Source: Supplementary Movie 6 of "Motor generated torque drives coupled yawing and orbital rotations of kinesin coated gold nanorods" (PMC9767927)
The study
The authors work in vitro with purified proteins, with no cells. They attach teams of kinesin motors to gold nanorods (40 × 68 nm) and study how the motors and microtubules move relative to each other.

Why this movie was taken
It is a surface-gliding assay, the reverse of the paper's main assay. Nanorods coated with the dimeric, weakly processive, plus-end-directed kinesin-6 ZEN-4 (C. elegans, residues 1-555) are attached sparsely to a glass surface (3-8 per 100 µm²). Microtubules polymerised from porcine tubulin, labelled with Cy5 and stabilised with paclitaxel, are added with 2 mM ATP at 27 °C. The grey signal is most likely Cy5 fluorescence, so bright filaments are microtubules; the nanorods were imaged separately and are probably not visible here. Single panel, no printed clock or scale bar. Images 100 ms apart, played at 5× speed; field 9.4 µm wide and 6.4 µm high (about 0.1 µm per pixel). Many file frames are duplicates.

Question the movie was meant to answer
How do microtubules, especially short ones, move when they contact immobilised ZEN-4-coated nanorods?

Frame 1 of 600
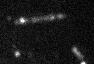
This is a minimal motility system: purified ZEN-4 motors sit as small teams on gold nanorods fixed to glass, and microtubules are the moving cargo. In worms, ZEN-4 is the kinesin of centralspindlin, which bundles microtubules at the central spindle during cytokinesis. Each motor uses ATP to step toward the microtubule plus end; because the rods cannot move, the filament should be pushed with its minus end leading. One weakly processive dimer soon lets go, but a team can keep hold. Paclitaxel suppresses growth and shrinkage, so displacement should reflect motors or diffusion.

At 3–8 rods per 100 µm², this field should hold only about two to five. A long microtubule may span several, which would fix its direction, whereas a short one may touch only one and be free to swivel, revealing how a single team handles its track.

The frame shows one microtubule about 5 µm long, a shorter one of about 1.3 µm that ends near a separate bright spot at the field edge, and a compact signal with a faint tail, possibly a very short or tilted microtubule. Bright spots on the filaments could be places held near the glass, perhaps at rods, or overlapping short microtubules. Polarity, attachment and movement cannot be judged from this single frame.

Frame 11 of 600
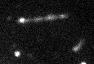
The short microtubule is swivelling about its inner end, as expected if a single ZEN-4 team holds it. That end stays within about 0.2 µm while the rest sweeps roughly 100° counterclockwise, as displayed, in 1 s. The turn is steady, at about 10° per 0.1 s with every step forward, so motor torque is a real candidate; free thermal swivelling of a filament this short should jitter back and forth. One swing is still too little to decide. The faint, curved free end is probably off the glass or blurred by motion, since microtubules this short are very stiff.

The long microtubule keeps its orientation within about a degree but shifts 0.2–0.3 µm along its axis toward the short one's side, with both ends moving together. This suggests gliding with at least two contacts; if ZEN-4 drives it, the leading end is the minus end. The bright spot stays put as the filament slides past, so it belongs to the surface, perhaps at a rod.

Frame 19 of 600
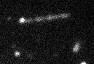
The single ZEN-4 team still appears to hold the short microtubule by its inner end, but the filament has all but stopped turning and is probably tilting. It steepens by only about 10–20° in 0.8 s, compared with the earlier quarter-turn, while its visible length shrinks as the free end fades. Paclitaxel makes depolymerisation an unlikely cause, so the free end has probably lifted away from the glass. The contact therefore seems flexible in tilt as well as rotation. No sustained gliding is apparent here.

The long microtubule's leading end advances gradually by about 0.2 µm with little change in heading, or roughly 0.2 µm/s. Such steady, one-way motion fits motor-driven gliding better than diffusion. The ZEN-4 construct named here moved faster, 0.30 µm/s, as teams on beads along suspended microtubules [PMC7876049]. The trailing end is now hidden near the stationary spot.

A third, blurred filament sweeps briefly past the short one and is gone within a few images, probably a microtubule diffusing in solution that no motor team captured.

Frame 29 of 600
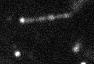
The single ZEN-4 team still holds the short microtubule by its base, while the free end rocks without net turning. Its visible length briefly grows to about 1.2 µm, then shrinks to a compact signal with a faint tip. Such a rapid reversal strengthens the tilting explanation: a stabilised microtubule would not regrow and shorten like this within about a second. The base makes no clear net movement, so the team is acting as a tether here, with no visible gliding. Rotation has stalled since the first quarter-turn.

The long microtubule keeps gliding without a break. Its leading end advances by another 0.2 µm in 1 s, and the labelling pattern along the lattice moves with it at the same rate. The bright patch near mid-filament does not move, because it marks the place where the lattice passes close to the glass, probably at a motor team, and not a feature of the filament itself.

Another blurred microtubule drifts in from outside the field, finally appearing to reach the leading tip at a steep angle. It is probably off the glass, so this may be overlap in projection rather than capture.

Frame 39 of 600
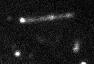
The ZEN-4 contacts keep the long microtubule gliding at an unchanged pace. Once the other filament clears the tip, the leading end can be seen to have advanced by about 0.2 µm in 1 s, with almost no change in heading. The steady rate is what continuous stepping by a team predicts. The trailing end is still hidden at the stationary spot. The bright patch near mid-filament stays within about 0.1 µm while the lattice slides through it, which supports a place held near the glass.

The neighbouring microtubule separates from the tip almost immediately and drifts out of the field, so it was not captured, supporting overlap in projection.

The short microtubule shows about 1 µm of its length and turns roughly 20° while its base holds within about 0.2 µm. Over nearly 3 s it has only jittered about one heading, so the tether resists both thermal swivelling and whatever drove the first quarter-turn. There is no clear gliding.

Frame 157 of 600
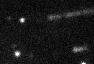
The single ZEN-4 team is now turning the short microtubule consistently in one sense while anchoring its end, so the contact looks more like an active swivel than a passive tether. The stall ends about 0.7 s into this interval. The filament then makes 2.8 counterclockwise turns in 11 s, about one per 4 s and close to the rate of the first quarter-turn. The base stays within about 0.2 µm. Thermal swivelling should reverse often, so a purely thermal reading no longer works; off-axis stepping, or a directional twist of each motor, could bias the rotation. The filament does not slide through the contact. Perhaps the motors have reached its plus end, but polarity is unmarked.

The long microtubule glides throughout at about 0.2 µm/s. Its trailing end has cleared the stationary spot by about 2.5 µm, its leading end has left the field, and a dim gap in its labelling travels with it. Its heading holds within about a degree until its trailing end slides off a faint surface speck some 1.4 µm behind the mid-lattice patch, then wanders over about 10°. A second contact was probably lost there.

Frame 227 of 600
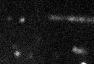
The long microtubule has stopped gliding and is now held at its trailing end, probably because a ZEN-4 team has walked as far as it can. A plus-end-directed motor pushes a filament minus end first, so the trailing end should be the plus end. The lattice stops about 0.9 s into this interval, when that end reaches the stationary patch it had been sliding through. It then stays within about 0.2 µm for roughly 6 s, while the rest swings through about 50° and partly back. The team therefore appears to dwell at the end instead of releasing.

The filament now pivots about one point, so no second contact restricts it any longer. Its reversing swing could be thermal, and greater length raises rotational drag steeply.

The short microtubule makes nearly two more counterclockwise turns in 7 s, averaging about 100° per second without a sustained reversal. This persistence strengthens the case for motor torque, perhaps from off-axis stepping by a team also stalled at the plus end, though its polarity remains unmarked.

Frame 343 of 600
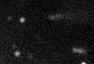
The ZEN-4 teams have settled into a lasting state, still holding each microtubule by one end without gliding or releasing it. The short microtubule makes three more counterclockwise turns in 11.6 s, nearly 4 s per turn and close to its earlier rate, with no sustained reversal. Thermal kicks alone should have reversed it, so sustained motor torque remains the better explanation; off-axis stepping is still a guess.

The long microtubule's trailing end stays within about 0.2 µm for all of this time, strengthening the case for end dwelling. A weakly processive dimer alone would probably have let go, so several motors likely share the hold.

The long filament only rocks back and forth, over about 50°. Rotational drag rises roughly with length cubed, so the same torque could be masked by thermal motion. Its distal part fades and returns several times, and fades again within about 0.5 s at the end, too abruptly and reversibly for bleaching or breakage; it probably lifts off the glass, with some blur from fast swings.

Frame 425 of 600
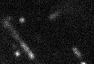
A surface-bound contact, probably another ZEN-4 team, has captured a third microtubule close to one end. This filament appears as a blur near the glass, sharpens, and then keeps its inner end within about 0.3 µm for the remaining 2.5 s or so, while its heading shifts only about 10°. It is close to 5 µm long. Its far part dims and brightens, as if tilting off the glass around one contact. No sustained gliding is evident yet, and nonspecific sticking cannot be excluded.

The short microtubule makes nearly two more counterclockwise turns in 8 s, but its rotation is interrupted. For about 1.5 s it halts at one heading, with its end still held, and then resumes at the earlier rate. The team therefore can stall without letting go and without allowing free thermal swivelling. Its held end traces a small circle of about 0.2 µm radius, so the pivot lies at or just inside that end, within optical blur.

The long microtubule remains held by its trailing end and rocks over roughly 35°. Its distal part reappears before fading again, as out-of-plane tilting predicts.

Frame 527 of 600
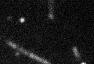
The ZEN-4 contact that caught the third microtubule near its inner end has now clearly begun transporting it, which makes nonspecific sticking unlikely. That end now leads, and it has passed out of the field some 1.8 µm beyond the capture site. The filament glides at 0.16–0.18 µm/s, a little slower than the long microtubule earlier. A bright stretch stays at the capture site as the filament slides through, probably where the team holds it near the glass. Plus-end-directed stepping makes the leading end the minus end, so most of the track still lay ahead of the motors at capture. At first the filament rocks over about 15° around that site. Then it swings across a faint stationary speck about 2 µm behind and its heading locks to within about a degree, so a second contact has probably caught it.

The two end-held microtubules fit the opposite case: teams with no track left dwell. The short one makes three more counterclockwise turns in 10 s without a sustained reversal. The long one keeps its pivot but now points about 55–60° further counterclockwise; by my rough estimate of its drag, diffusion alone could do this.

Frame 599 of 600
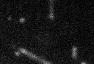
The ZEN-4 team still turns the short microtubule about its held end, adding nearly two more counterclockwise turns in 7 s. Each half-second adds close to 48° on average, with no sustained reversal. By my rough estimate, a freely swivelling filament this short would jitter by tens of degrees per step, so several motors, by off-axis stepping or some other directional twist, seem to set its angle rather than merely bias it.

The long microtubule keeps its held end within about 0.2 µm but rocks over 25–30° and returns, as expected for thermal motion.

The third microtubule glides a further 1.4 µm at about 0.19 µm/s without a clear pause. Its heading stays locked to about a degree until its trailing end slides off the faint speck behind the capture site, leaving that dim speck uncovered. Its heading then wavers by about 5°. The loosening at just this moment supports the speck as a second contact, now lost.

Over the movie, ZEN-4 teams glide filaments with track left and, probably at the plus end, hold on; polarity remains unmarked.

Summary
The 600 images are all distinct, so at 100 ms each the movie spans 60 s. Small, fixed ZEN-4 teams appear to glide a microtubule while track remains, then hold its end. The team holding the short microtubule first turns it a quarter-turn (frames 1–11, 1 s), then stalls for about 3.5 s. From frame 46 (4.6 s) the filament turns counterclockwise, as displayed, about its held end until the movie ends, about one turn per 3.8 s and more than 14 turns in all. One further stall lasts about 1.5 s (frames 362–377).

The long microtubule glides steadily at about 0.22 µm/s without a pause. At about 16.5 s its trailing end stops and stays held while the rest rocks, still held at the end. The hold lies where a stationary bright patch marked mid-filament at frame 29, so the same team probably transported it and then dwelled.

A third microtubule is captured at about 40 s, where the kymograph brightens abruptly. From about 43 s it glides at 0.16–0.19 µm/s through that fixed point. Plus-end-directed stepping would make the leading ends minus and the held trailing end plus, but polarity is unmarked. Teams of the same ZEN-4 construct on beads moved at 0.30 µm/s along suspended microtubules [PMC7876049], somewhat faster than here.

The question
The movie answers partly. The motion of a short microtubule is clear: it stays held at one end and rotates persistently in one sense, with two stalls, without gliding or detaching (frames 46–600). Longer filaments glide (frames 1–165 and 430–599), and one then pivots about its trailing end (frames 165–599), rocking without a full turn.

The cause is less secure. Persistence argues for motor torque over diffusion, but this is one short filament with no ATP-free control. The nanorods are not identified, the number of engaged motors is unknown, and the short filament is already held at frame 1, so its arrival and any earlier gliding are missed.

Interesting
1. *Steady, one-handed rotation with stalls.* The short filament turns at about 100° per second and never makes a sustained reversal. The same construct drove left-handed helical motion of beads at 0.37 turns per second, read as torque from off-axis stepping [PMC7876049], but that rotation is around the microtubule's axis, whereas here the filament swings in the plane of the glass. A directional twist of each motor is an alternative to off-axis stepping. Confidence is high for the motion, moderate for motor torque and low for its mechanism. Test many polarity-marked filaments across ATP concentrations, with AMP-PNP or ADP controls.

2. *Transport becomes end-holding at one site.* The long filament's mid-lattice contact later holds its trailing end for more than 40 s. Teams of weakly processive motors may resist end detachment, perhaps helping ZEN-4 keep overlaps bundled in cells. While held, this filament drifts about 100° counterclockwise in net, the same sense as the short one, but diffusion alone could give this. Confidence is moderate. Measure end-dwell time against motor number per rod, using polarity marks.

3. *Second contacts fix direction.* Faint stationary specks are present before the filaments reach them, possibly nanorod emission or adsorbed tubulin. One marks the third filament's capture site. That filament's heading locks as it swings onto another speck (frame 490) and loosens as its trailing end leaves it (about frame 583). The long filament's heading loosens in the same way near frame 105. Confidence is low to moderate that specks are rods. Image rods simultaneously and compare headings with one or two contacts.

